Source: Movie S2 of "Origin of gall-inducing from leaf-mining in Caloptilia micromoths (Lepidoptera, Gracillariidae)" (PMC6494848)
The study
The authors compare the development of two related micromoths (Gracillariidae), Caloptilia cecidophora, already known to induce leaf galls, and Caloptilia ryukyuensis, which does not. They use leaf sections, removal of larvae, measurements of insects at each stage, and filming to ask how the larva's way of life relates to its development and growth.

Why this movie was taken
It documents the development of C. cecidophora on leaves of its host plant Glochidion obovatum; a companion movie covers C. ryukyuensis. Insects are untreated, from field-collected or laboratory-reared material. Ordinary colour video, with no fluorescent marker or stain; the methods give a Pentax K3 camera with a Leica S6E binocular microscope. It appears to be an edited sequence that opens with a title card beside a moth and carries printed captions naming larval instars in Roman numerals. Magnification probably changes between shots. No clock or frame interval is stated, and no scale is given for the movie.

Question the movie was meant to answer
Where is the larva at each stage, what do it and its mouthparts look like and do, and how does the leaf around it look?

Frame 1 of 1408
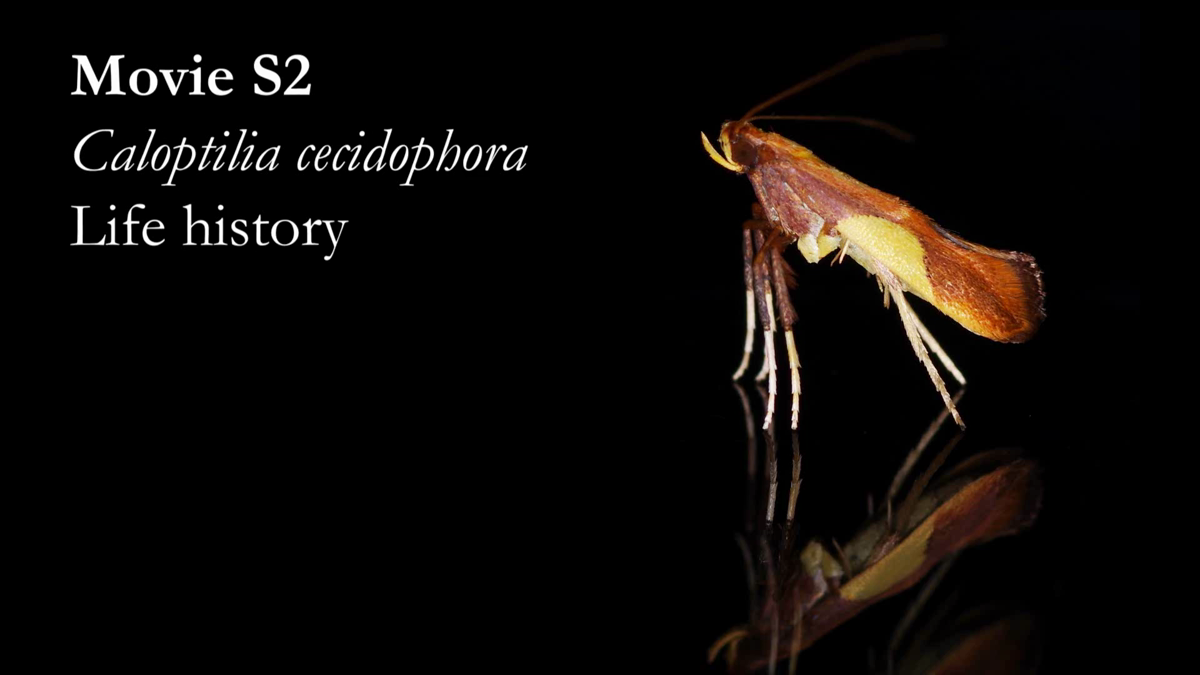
The system is a moth and its host leaf: *Caloptilia cecidophora*, whose larvae live within *Glochidion obovatum*. In gracillariids generally, a female lays eggs on the leaf and the hatchling bores in. Early instars typically have a flattened head and blade-like mandibles that slice open cells so the larva can drink their contents; after a later moult, a rounder head with chewing jaws lets it eat solid tissue. Many *Caloptilia* then leave the mine and roll the leaf, but this species is known to induce a gall, in which leaf cells proliferate and can provide both food and shelter. The film should let us match each instar to its position in the leaf, its mouthparts and the plant's response, and so ask whether the change in lifestyle coincides with a change in body form.

For now, the title card shows only the end product, an adult. Its development is complete: scaled wings fold along the body, long antennae sweep back, and upcurved labial palps have replaced the larva's feeding head as the most obvious structures in front. It props its forebody high on the fore and middle legs, the usual *Caloptilia* resting posture. No larva, leaf or gall is visible yet, so this frame says nothing about how the gall starts.

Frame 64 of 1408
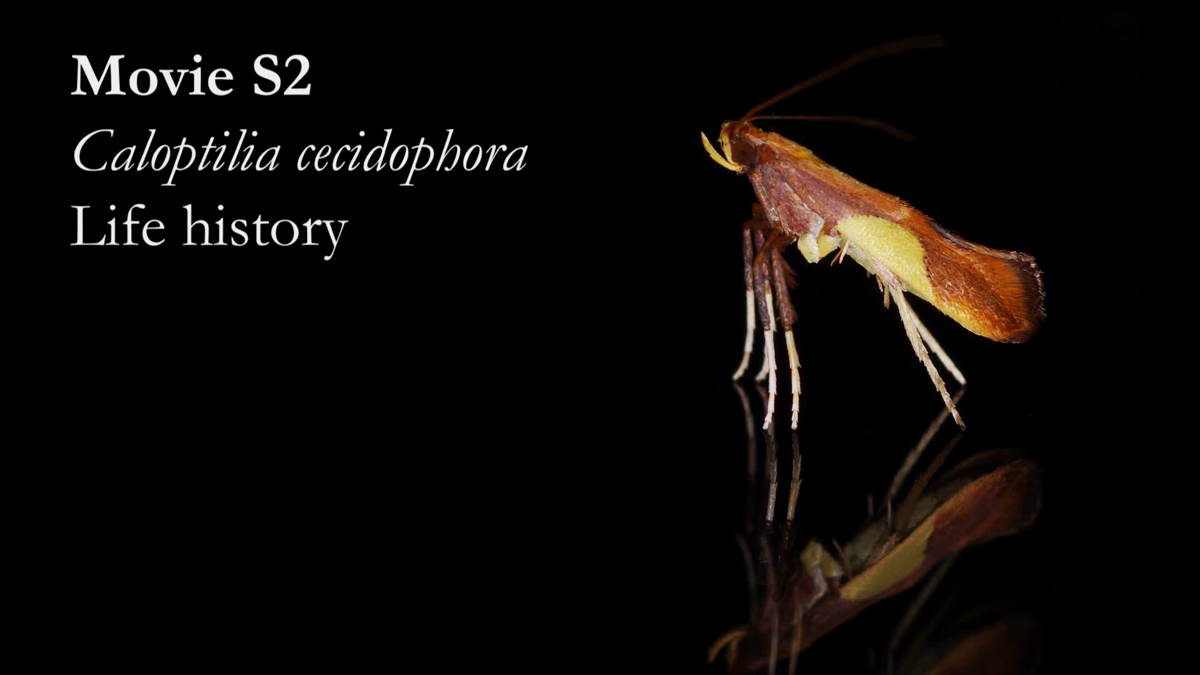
The adult moth has not changed: its antennae, palps, legs and folded wings hold exactly the same positions as in the opening frame. This is most likely a still photograph under the title, with the slight dimming probably an editing fade, so the lack of movement cannot be read as the moth resting and tells us nothing about its behaviour or physiology. The leaf, the larva and any gall have yet to appear, and the questions about where each instar lives and how it feeds remain open.

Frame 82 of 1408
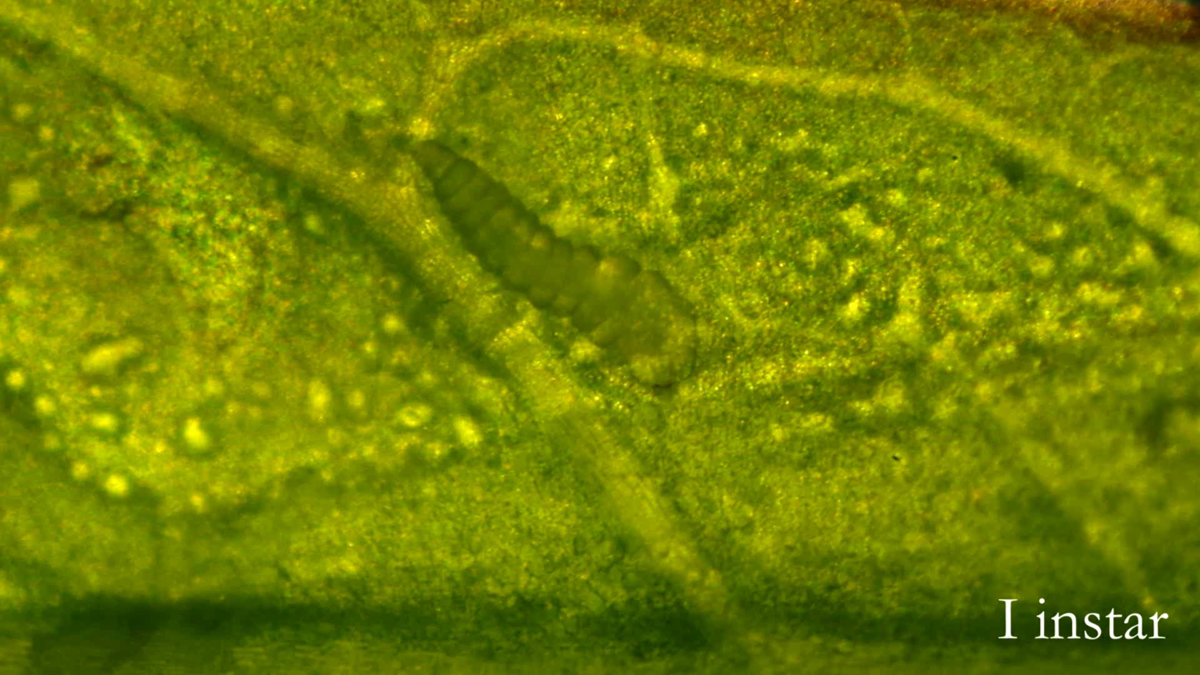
The first-instar larva is now a miner, apparently lying within the leaf: its segmented, semi-transparent body is seen as if through a thin covering of plant tissue, wedged alongside a vein near a branch point. The body is broad at one end, probably the head and thorax, and tapers toward the tail at the vein junction. No legs are evident, and the outline suits a larva that pushes through a narrow space.

Its mouthparts are not resolved, so sap-feeding with blade-like mandibles remains an inference from other gracillariids. Its greenish tint could be ingested plant sap or simply leaf showing through a clear body.

The leaf still has clear veins, with no obvious swelling around the larva, so galling is not apparent at this stage. The pale flecks nearby may be drained or separated cells, but could also be ordinary leaf texture. The larva shows no clear movement yet in this brief opening of the shot.

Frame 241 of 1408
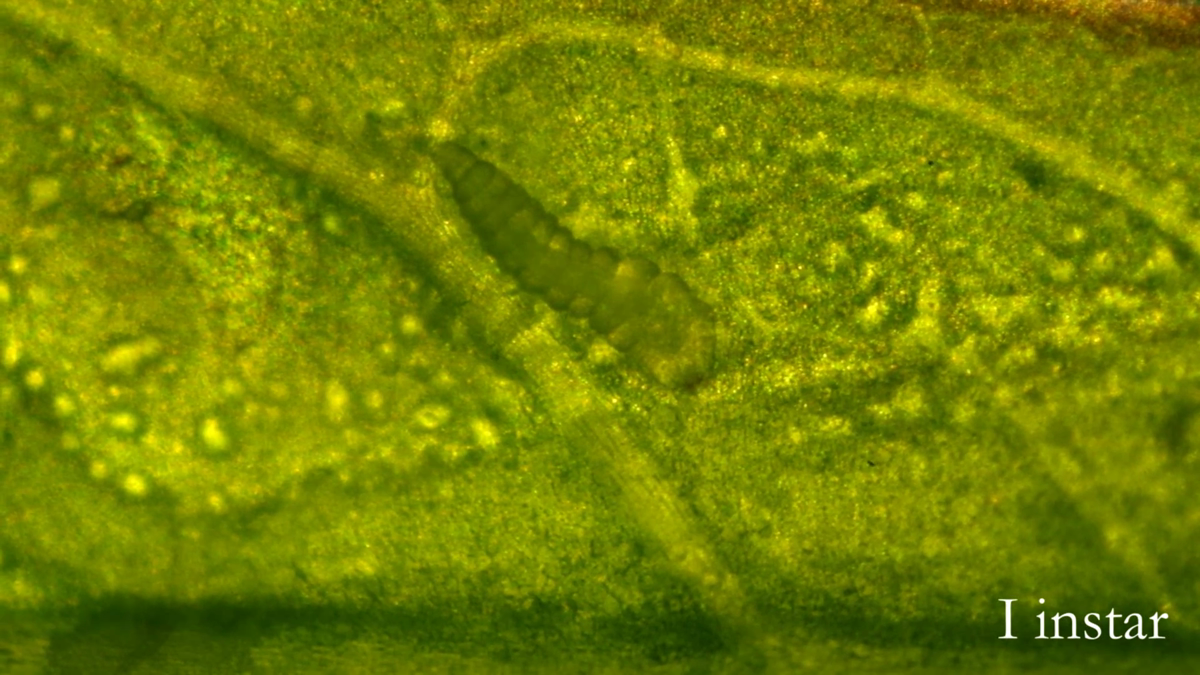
The first-instar larva turns its head while the rest of the body stays anchored in the mine. Its tail remains tucked against the branch point, and the trunk keeps its place among the leaf grains once the slow drift of the whole leaf is allowed for. For the first half of the shot the small dark patch at the front, probably hardened mouthparts, stays put. It then swings away from the vein by roughly a tenth of the body width and is held there. As it turns, a pale space at the outer flank of the head opens and then narrows again.

A turn like this with the body braced is what a sap-feeder would do to bring its mandibles to fresh cells, but no cutting stroke is seen, and a searching movement or a small change of posture would look similar. No travelling wave of segmental contraction is visible, so the larva is not advancing along its mine.

The leaf is unchanged: the veins keep their course and no swelling appears. Gall growth would need cell divisions, probably over days, so its absence in one short shot cannot rule out an early response in deeper tissue.

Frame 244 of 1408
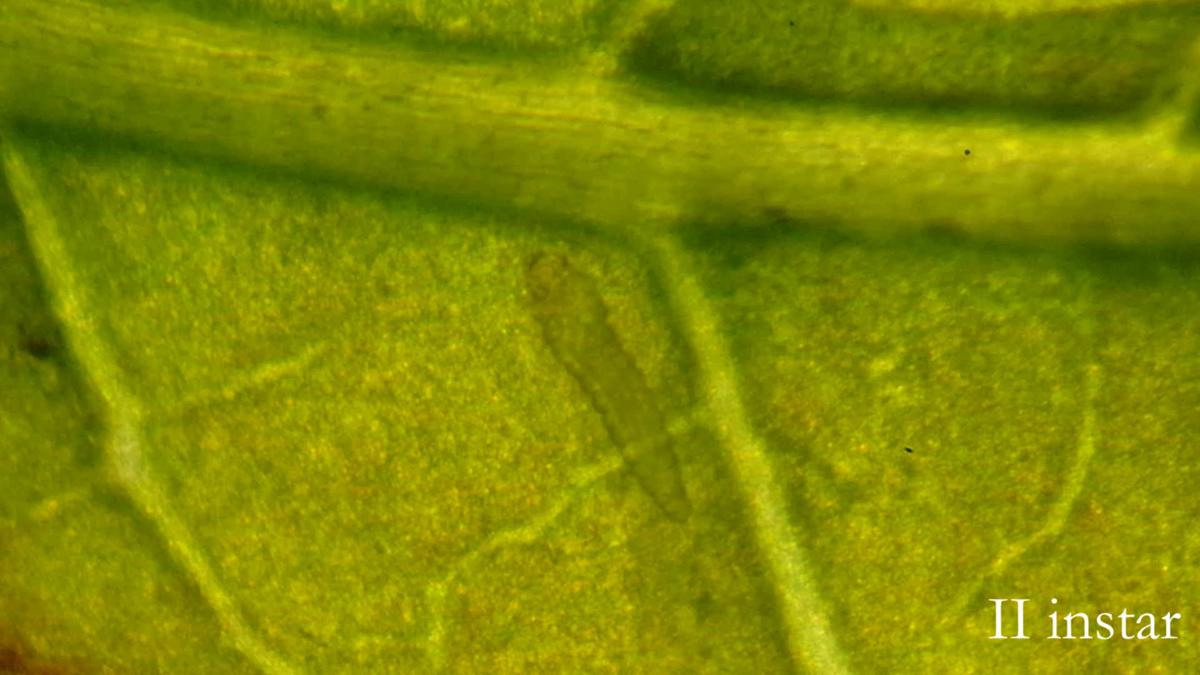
The larva is now a second instar and still appears to be a miner inside the leaf blade, so the first moult has not taken it out of the plant. The moult itself is skipped by a cut to another leaf area, perhaps another individual, and growth cannot be judged without a scale.

The body lies in the angle between the thick vein, probably the midrib, and a side vein. Its blunt, faintly brownish end, probably the head, is near the thick vein, and the tail tapers away. The body is translucent, with finely scalloped segment edges and no visible legs, and a minor vein can be followed faintly through it. The larva therefore probably lies over the vein, close beneath the surface. A duller track with a distinct edge continues behind the tail, as expected of the mine already cut. In this species the first two instars are described as leaf-miners taking nutrients from epidermal cells (PMC6812778), which fits, although the mandibles are unresolved.

The blade shows no swelling, so any gall response is either not yet started or hidden in deeper cells.

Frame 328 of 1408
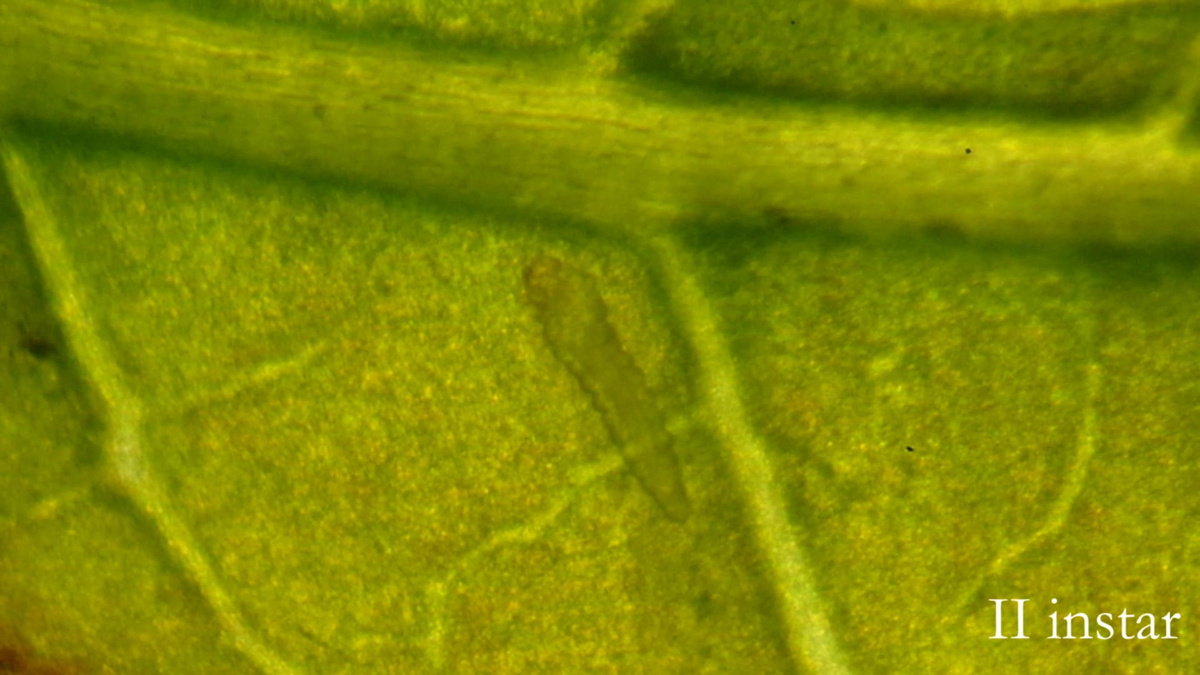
The second-instar larva turns its head while its trunk stays fixed in the mine. The brownish head capsule tilts steadily away from its starting pose, and its dark rim shifts around the front edge. The scalloped flanks, the tail and the nearby veins barely change, so the head is by far the most active thing in the leaf. This suits a sap-feeder that anchors its body and swings blade-like mandibles through the cells within reach. No mandible stroke is visible, though, so exploring the mine front or simply changing posture would look much the same.

No wave of contraction passes along the body, and no newly opened space appears ahead of the head, so the mine is not visibly lengthening. The surrounding blade remains unswollen. If the larva is feeding, it is doing so without any rapid visible collapse of the neighbouring tissue, and slow gall growth cannot be assessed in so short a shot.

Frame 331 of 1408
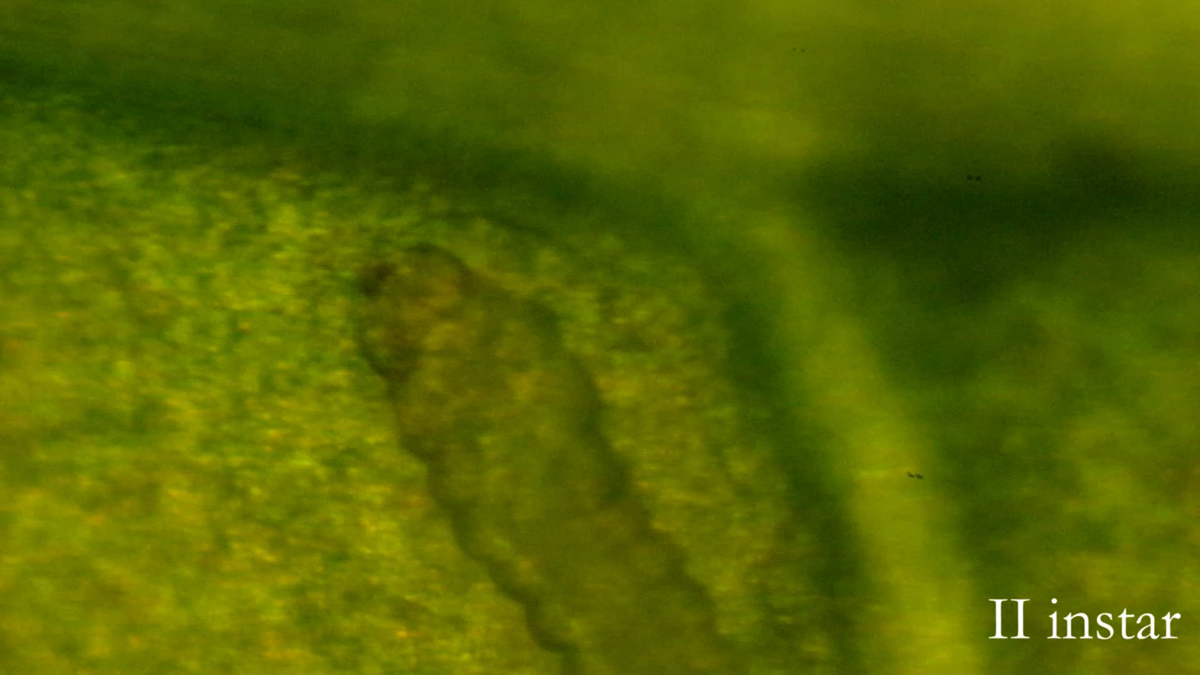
The second-instar larva is still a miner in the same corner between the thick vein and side vein; its larger size comes from a closer view, not growth. The closer view strengthens the reading of the blunt end as the head. A small dark brown patch sits at its tip, on the side facing away from the side vein, and is probably hardened cuticle around the mouthparts. That would point the feeding end at the open blade rather than at the vein, although the mandibles are still unresolved.

Behind the head, the body is broad and lobed at each segment, with no visible legs, and the leaf's granular texture comes right up to its flanks. A faint curved line near the head may mark the edge of the mine, where the epidermis has been separated from the cells below, but it could be shading from the vein. The blurred veins lie at a different focal depth, so they cannot be read as swollen, and no gall is evident.

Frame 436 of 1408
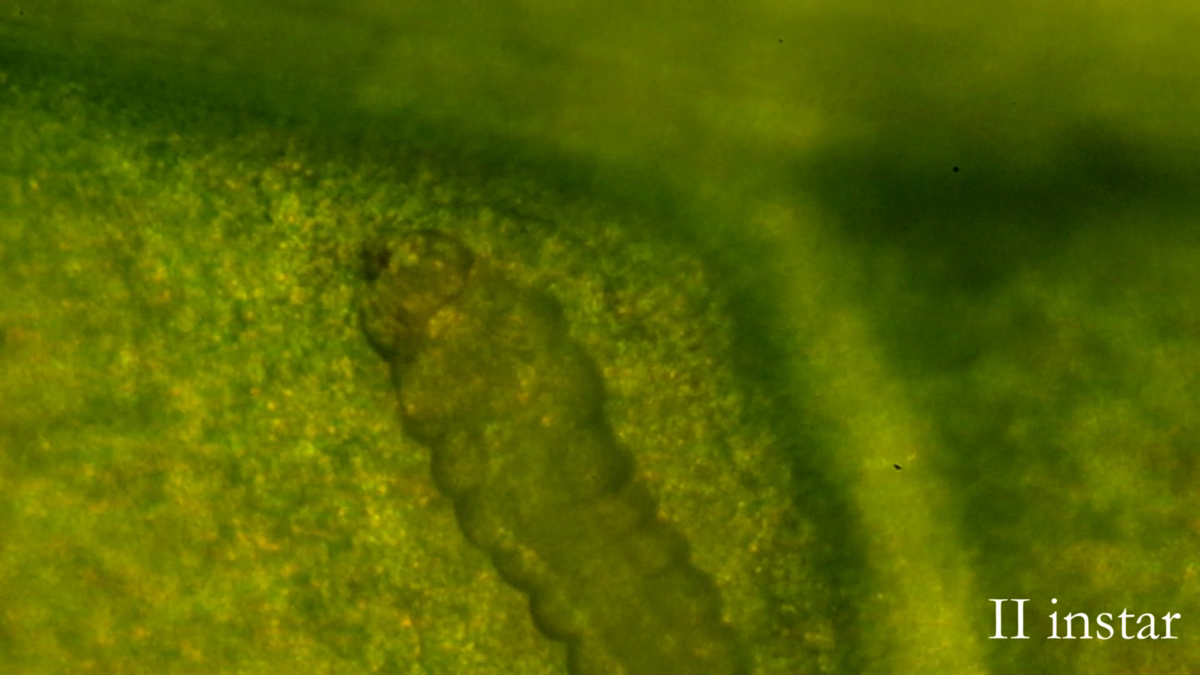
The second-instar larva keeps turning and tilting its head while its trunk stays anchored in the mine. Between equally sharp moments the dark patch at the head tip changes position and shape, and the rounded rear margin of the head moves with it. The scalloped flanks behind keep their place among the leaf grains, and no wave of contraction passes along the body. The focus was also moved during the shot, but the head shifts several times more than the trunk or leaf beside it, so this is the animal's own movement. The head and neck muscles are probably working the mouthparts against the front of the mine, as sap-feeding would require, yet no cutting stroke can be followed.

The larva and the granular leaf cells beside it become sharp together, while the vein surface sharpens at another depth. This strengthens the case that the larva lies within the blade, level with living-looking green tissue. The dark tip is probably hardened mouthparts pressed close to these cells, but the mandibles' shape is still unresolved. The cells ahead show no clear collapse, and no gall swelling is evident.

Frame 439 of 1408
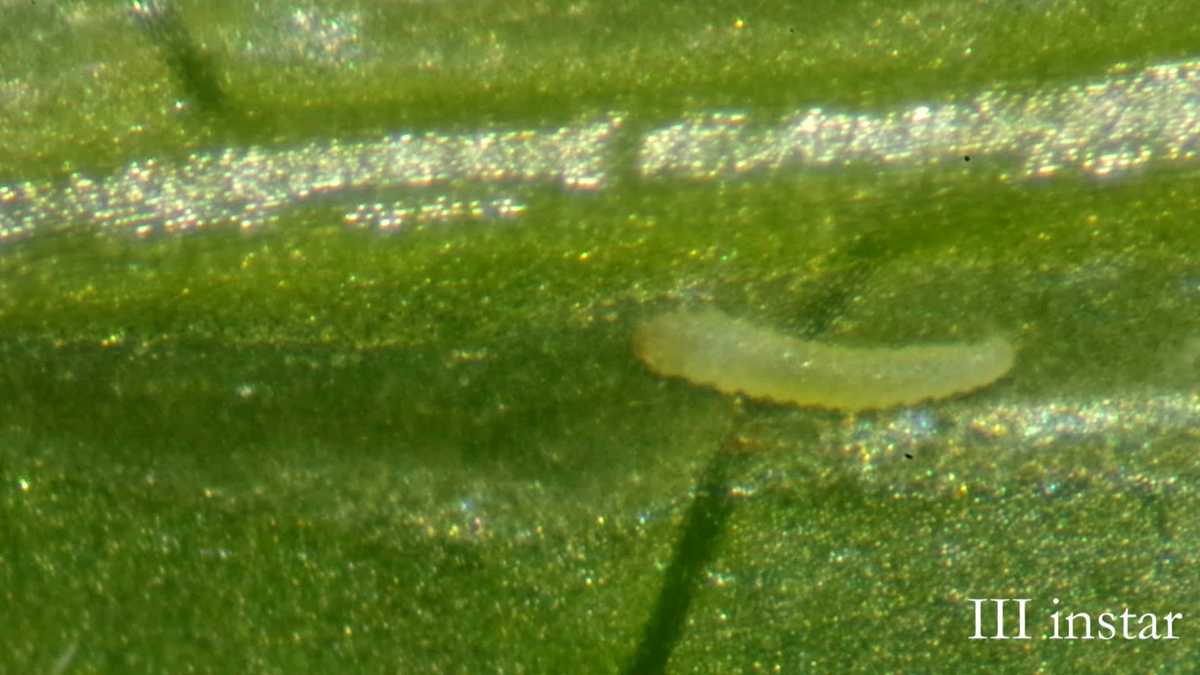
The third-instar larva is still in a narrow chamber beside the thick vein, probably the midrib, but that chamber may now be more than a mine. A smooth, duller strip of leaf runs parallel to the vein around the larva, and the side vein fades where it enters the strip. This could be a mine roof lifted from the green tissue, or tissue beginning to thicken into a gall. Surface view alone cannot separate loosened epidermis from dividing cells.

The larva itself is cream-coloured, plump and gently curved, lying across the path of the side vein. Its blunter, brownish end is probably the head, and its segments form a fine scalloped edge. Glints over its back suggest a transparent covering, though an opened chamber is possible. The paler look owes partly to the changed lighting, so it does not show a new diet, and neither legs nor mouthparts are resolved. The second moult falls in the cut, and growth cannot be measured.

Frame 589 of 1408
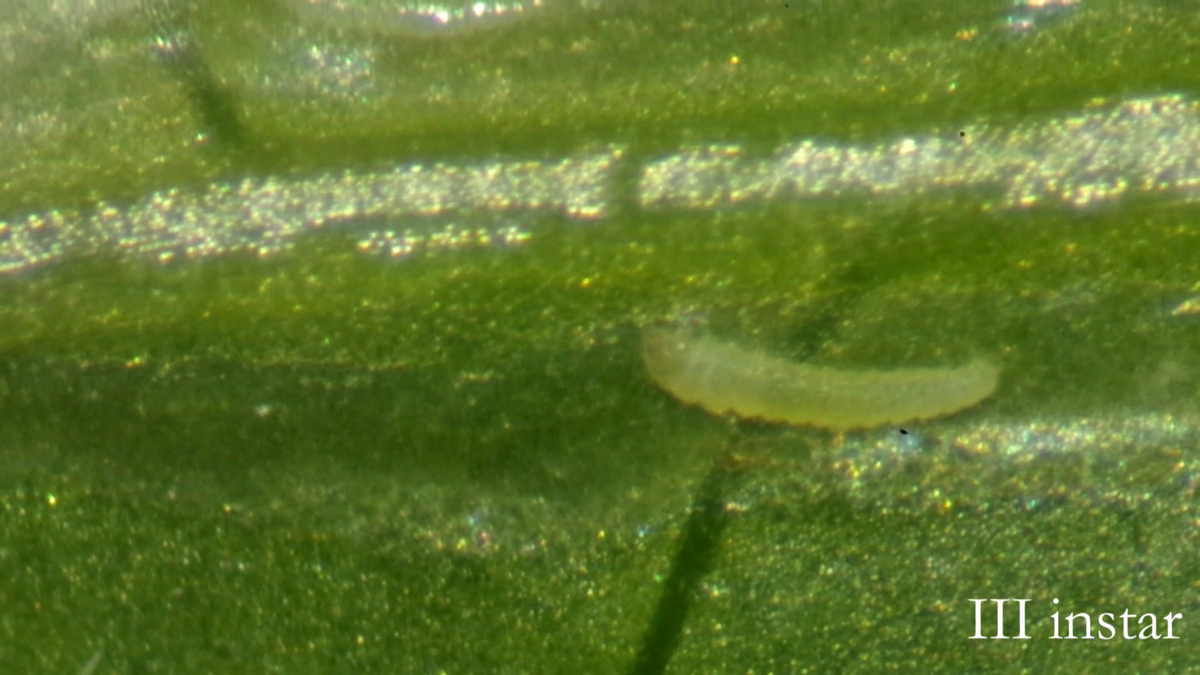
The third-instar larva stays in its chamber and repositions only its front end. During the shot, the brownish tip, probably the head, turns slightly toward the thick vein and appears to draw back a little, then holds that pose. The trunk keeps its curve across the side vein, so muscles of the head and thorax probably make this movement while the rest of the body stays braced. The larva looks shorter, but the leaf landmarks close together by nearly as much, so most of this is a scale change rather than contraction.

The turn could bring the mouthparts to fresh cells on the vein side, but probing or a response to the lamp would look similar. There is no repeated sweep or jaw stroke, and no cells visibly disappear, so feeding is not shown.

The dull strip of leaf keeps its borders along the vein. It still cannot be read as either a lifted mine roof or an early gall, since cell proliferation would be too slow for a short shot.

